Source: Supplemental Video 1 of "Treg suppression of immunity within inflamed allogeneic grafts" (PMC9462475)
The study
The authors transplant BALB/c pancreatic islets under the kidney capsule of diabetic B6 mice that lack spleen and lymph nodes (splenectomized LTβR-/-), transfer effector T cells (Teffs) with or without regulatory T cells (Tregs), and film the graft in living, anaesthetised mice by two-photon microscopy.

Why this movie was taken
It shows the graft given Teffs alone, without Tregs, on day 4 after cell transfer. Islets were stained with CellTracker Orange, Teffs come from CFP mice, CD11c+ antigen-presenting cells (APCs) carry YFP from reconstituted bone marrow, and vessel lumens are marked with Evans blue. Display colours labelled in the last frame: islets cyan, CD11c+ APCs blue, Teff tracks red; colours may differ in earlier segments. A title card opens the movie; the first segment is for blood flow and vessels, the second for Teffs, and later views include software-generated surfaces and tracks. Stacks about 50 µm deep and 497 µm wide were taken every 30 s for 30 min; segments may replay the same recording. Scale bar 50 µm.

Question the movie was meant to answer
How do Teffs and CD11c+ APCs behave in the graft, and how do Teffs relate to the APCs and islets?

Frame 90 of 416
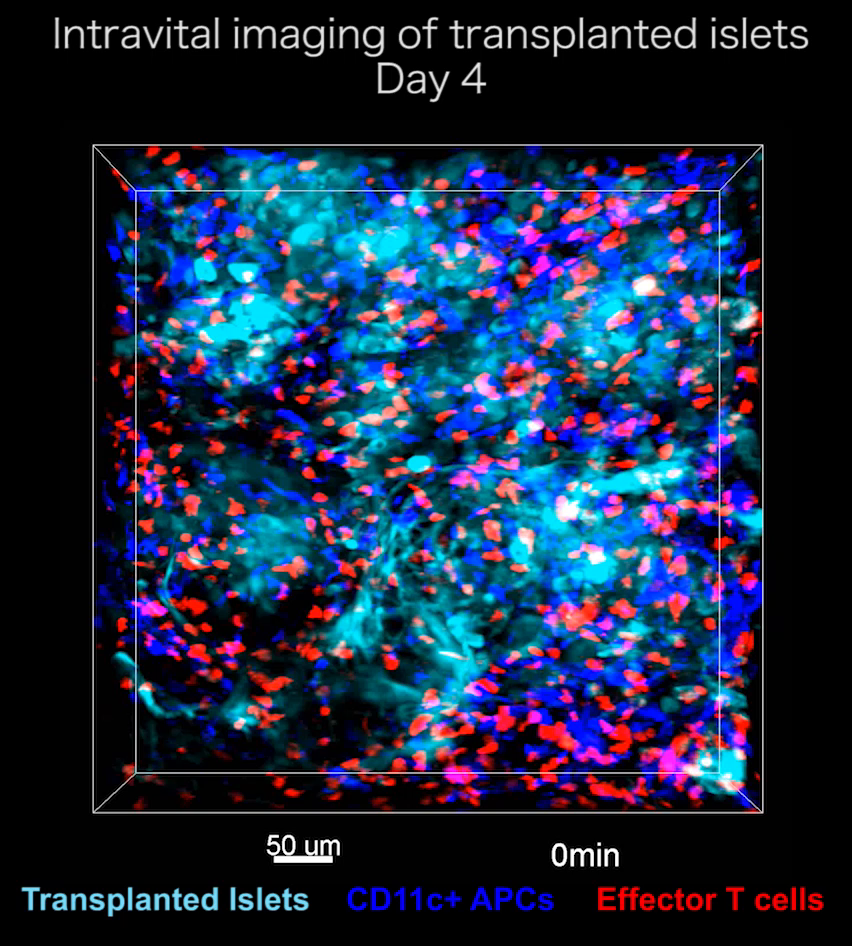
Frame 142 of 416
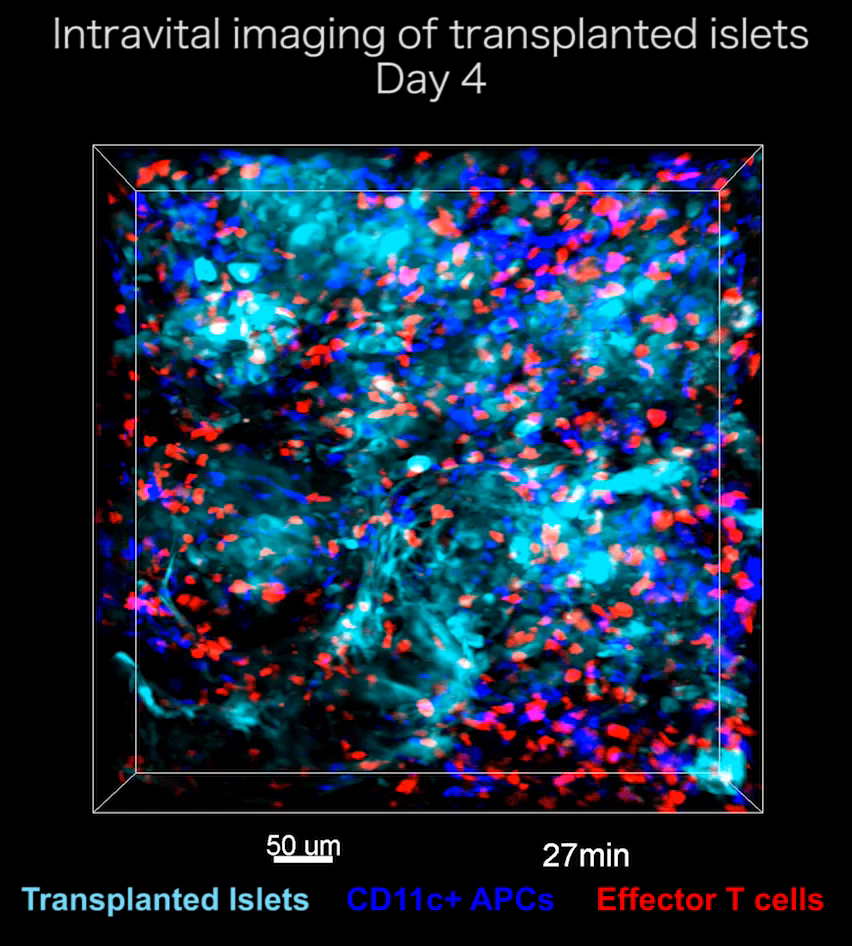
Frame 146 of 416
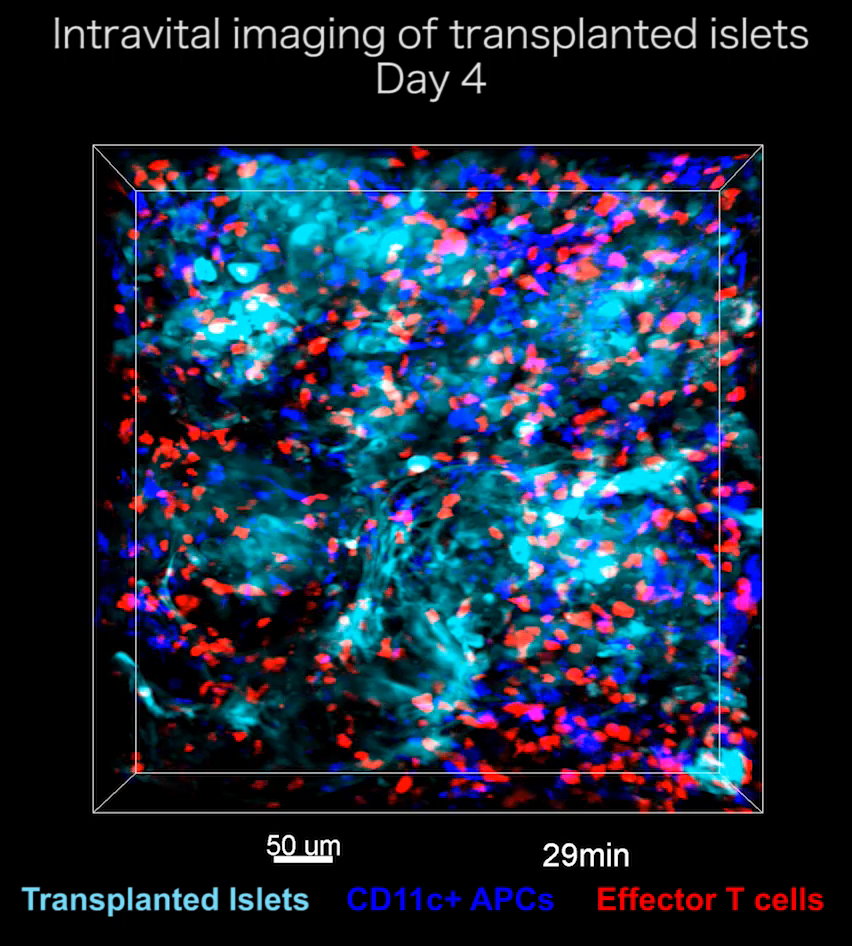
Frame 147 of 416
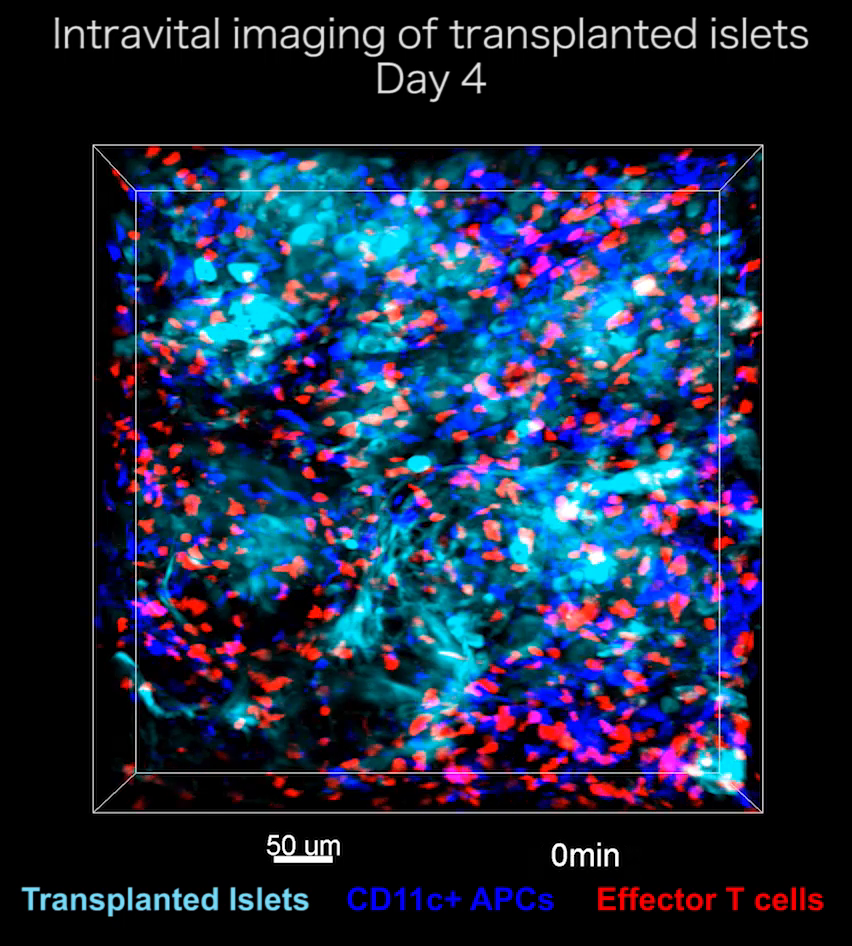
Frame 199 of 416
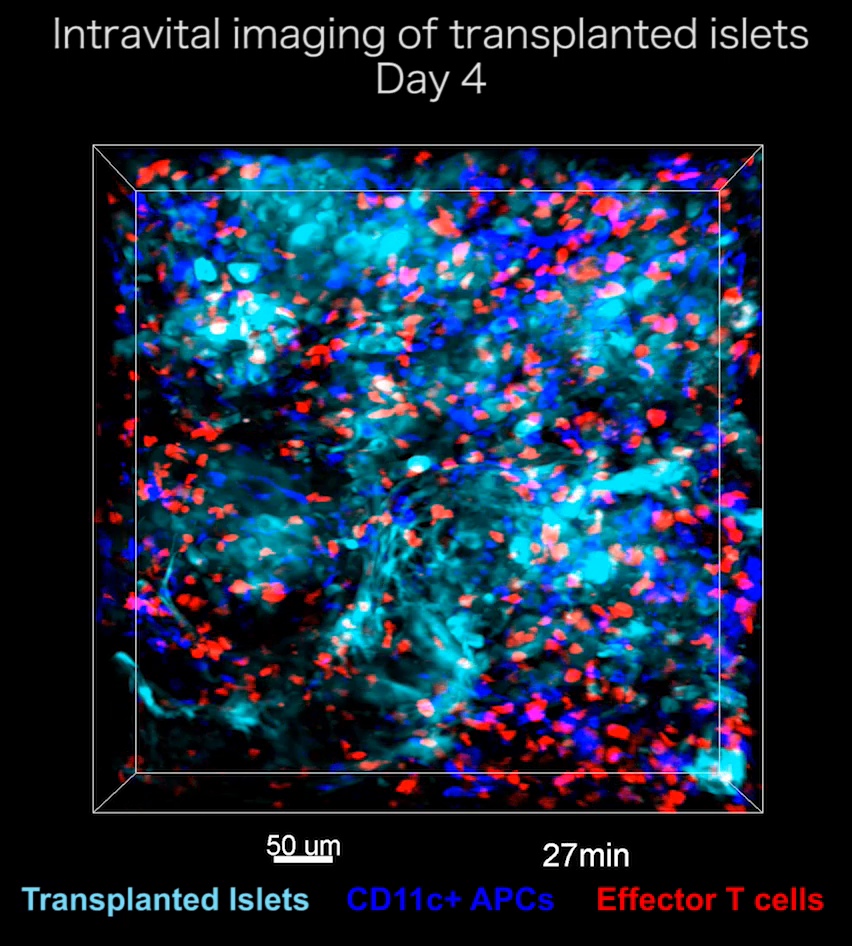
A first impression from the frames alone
Teff crawling and stopping appear independent of local CD11c+ APC density. Frames show APCs heavily biased to one side of the graft while Teffs are numerous on both. The earlier motility reading found about 5 µm/min in the plane in both regions and similar shares of confined cells. Established knowledge predicts more stopping where cognate APCs are dense. Inference: at day 4 without Tregs, arrest may depend on rare cognate APCs, donor antigen on islet cells, matrix or cell state rather than APC number. The tangled tracks in the APC-rich corner would mislead a viewer who judged by eye.

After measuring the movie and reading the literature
T cells pause equally in APC-dense graft areas
In one film of a mouse islet graft being rejected, transferred effector T cells paused about as often where antigen-presenting cells were dense as where they were sparse, although their paths were slightly more winding in the dense areas.

This cannot be settled from a projected film of one mouse: 3D tracks, CD4/CD8 identity and MHC-II blockade are missing. Within that limit, effector T cells attacking this graft paused equally often whether CD11c+ cells were dense or sparse, and one part of the first reader's claim did not hold.

The two Teff segments replay one 28-minute recording. I averaged them, found no drift, tracked the red cells and mapped APCs. The APC bias is real but graded, about twofold between the named regions.

Tracks stopped more than half the time numbered 42/271, 42/271, 31/271, 37/271 and 43/272 from the lowest to the highest APC quintile. Mean speed stayed at 4.3-4.6 µm/min, and neither measure exceeded a shifted-map null. To test whether depth projection hides contact slowing, I simulated cells and APCs in five layers, rendered and retracked them. Halving speed in true contact gave stopping correlations of 0.10-0.12, against 0.015 in the film. Strong general arrest is therefore unlikely. Modest slowing is not excluded: the speed correlation lies between the null and halved cases, and steps over the brightest APCs are slower by 0.32 µm/min, CI -0.65 to -0.03.

Confinement is not equal. Straightness falls from 0.51 to 0.45 across quintiles. The trend is weak but keeps its sign over five tracking settings, shift p 0.02-0.09; null simulations at matched crowding gave 0.04 and -0.041, against -0.160 in the film. It vanishes at fine spatial scale, fades in long tracks, and rarely separates the two named regions. So the tangled corner is not wholly misleading.

In the Treg-treated movie Teffs again do not slow or stop more among APCs; they stop slightly less, so strict independence does not repeat.

The paper already gives most of the reason: contacts of about two minutes, fewer than 2% prolonged, and the slowest Teffs in the cluster with fewest contacts. The expectation of arrest comes largely from cognate monoclonal cells. OT-I effectors in kidney grafts do slow on cognate host DCs and speed up after DC depletion, and CD4 arrest in diabetic pancreas follows local APCs. The Teffs here are mixed CD44hi CD4 and CD8 cells.

I call this a new case of a known kind; what is left as new is the density comparison itself. Rare cognate APCs, islet antigen and matrix as causes are untested; Teffs over islet-bright areas were slightly faster.

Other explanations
1. Modest contact slowing diluted by ~50 µm of projected depth (about 30%). For: brightest-APC steps -0.32 µm/min; isolated-step estimate negative; speed rho -0.068. Against: stopping flat; within-track differences not negative. Only slowdowns of half or more were simulated in 3D.
2. A rare cognate subset arrests and is averaged out (about 50%; compatible with the main reading). For: OT-I effectors in kidney grafts hold cognate host DCs 18 vs 6 min, with lower speed and more arrest. Against: paper finds <2% prolonged contacts; the count of mostly stopped tracks is flat.
3. Tracking error in crowds makes dense-area paths look winding (about 20%). For: APC density and Teff crowding correlate (0.32); the trend is weak in the fairly crowded class (-0.045) and long tracks (-0.049). Against: null simulations at matched crowding and straightness (672-680 vs 697 spots) gave straightness rho 0.04 and -0.041; trend persists with crowding as covariate and in the least crowded tracks (-0.113).
4. Dim APCs fill the poor side (about 10%). Against: at a low threshold (>8) coverage is 26-37% vs 60%. YFP-negative or display-clipped APCs cannot be excluded.
5. Islet antigen, matrix or vessels set arrest: untested. Teffs projected over islet-bright areas were slightly faster (rho 0.126).

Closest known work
Nearest: PMC4999515 (opened): OT-I effectors in kidney grafts; cognate host-DC contacts 18 vs 6 min, slower, more arrest; DC depletion raises velocity. Same: transferred effector T cells and host CD11c+ cells in a graft. Differs: monoclonal cognate cells, kidney, APC effect present.
PMC9462475 (source, opened): same graft; brief contacts and motile Teffs already reported. Left as new: only the regression on local APC density, in one field.
PMC5778106 (opened): in diabetic pancreas CD4 arrest is MHC-II dependent and correlates with local APC recruitment. Differs: TCR-transgenic, opposite result.
PMC6743022 (opened): low antigen gives motile contacts, high antigen arrest, in lymph node.
PMC6365440 (opened): T cells arrest in islet vessels near CD11c+ cells.
PMC5990596, PMC5063845, PMC7369940: search abstracts only.

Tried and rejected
Drift as a source of motion (none). Box lines detected as cells in the first run; inpainted, later margins cut. Teff bleed into the APC channel: APC signal at Teff centres is lower than the time average (5.6 vs 9.8), so contact may be underestimated. Treating tracks as independent made the straightness trend look very strong (p 6e-6); shift nulls weakened it to 0.02-0.09. A 15-px local measure of confinement showed no trend. Scaling measured steps by 0.7 or 0.85 only shows statistical sensitivity; the projection control in a check is the stronger test. Earlier density-based simulation had fewer cells (about 400 spots) and its slowdown runs gave straightness rho -0.011 and 0.101. Video 3: Teffs faster (rho 0.101, shift p 0.022) and stopping less (rho -0.115, p 0.002) with more APC; APC and islet signal are anticorrelated there (-0.72), so not read as an APC effect.

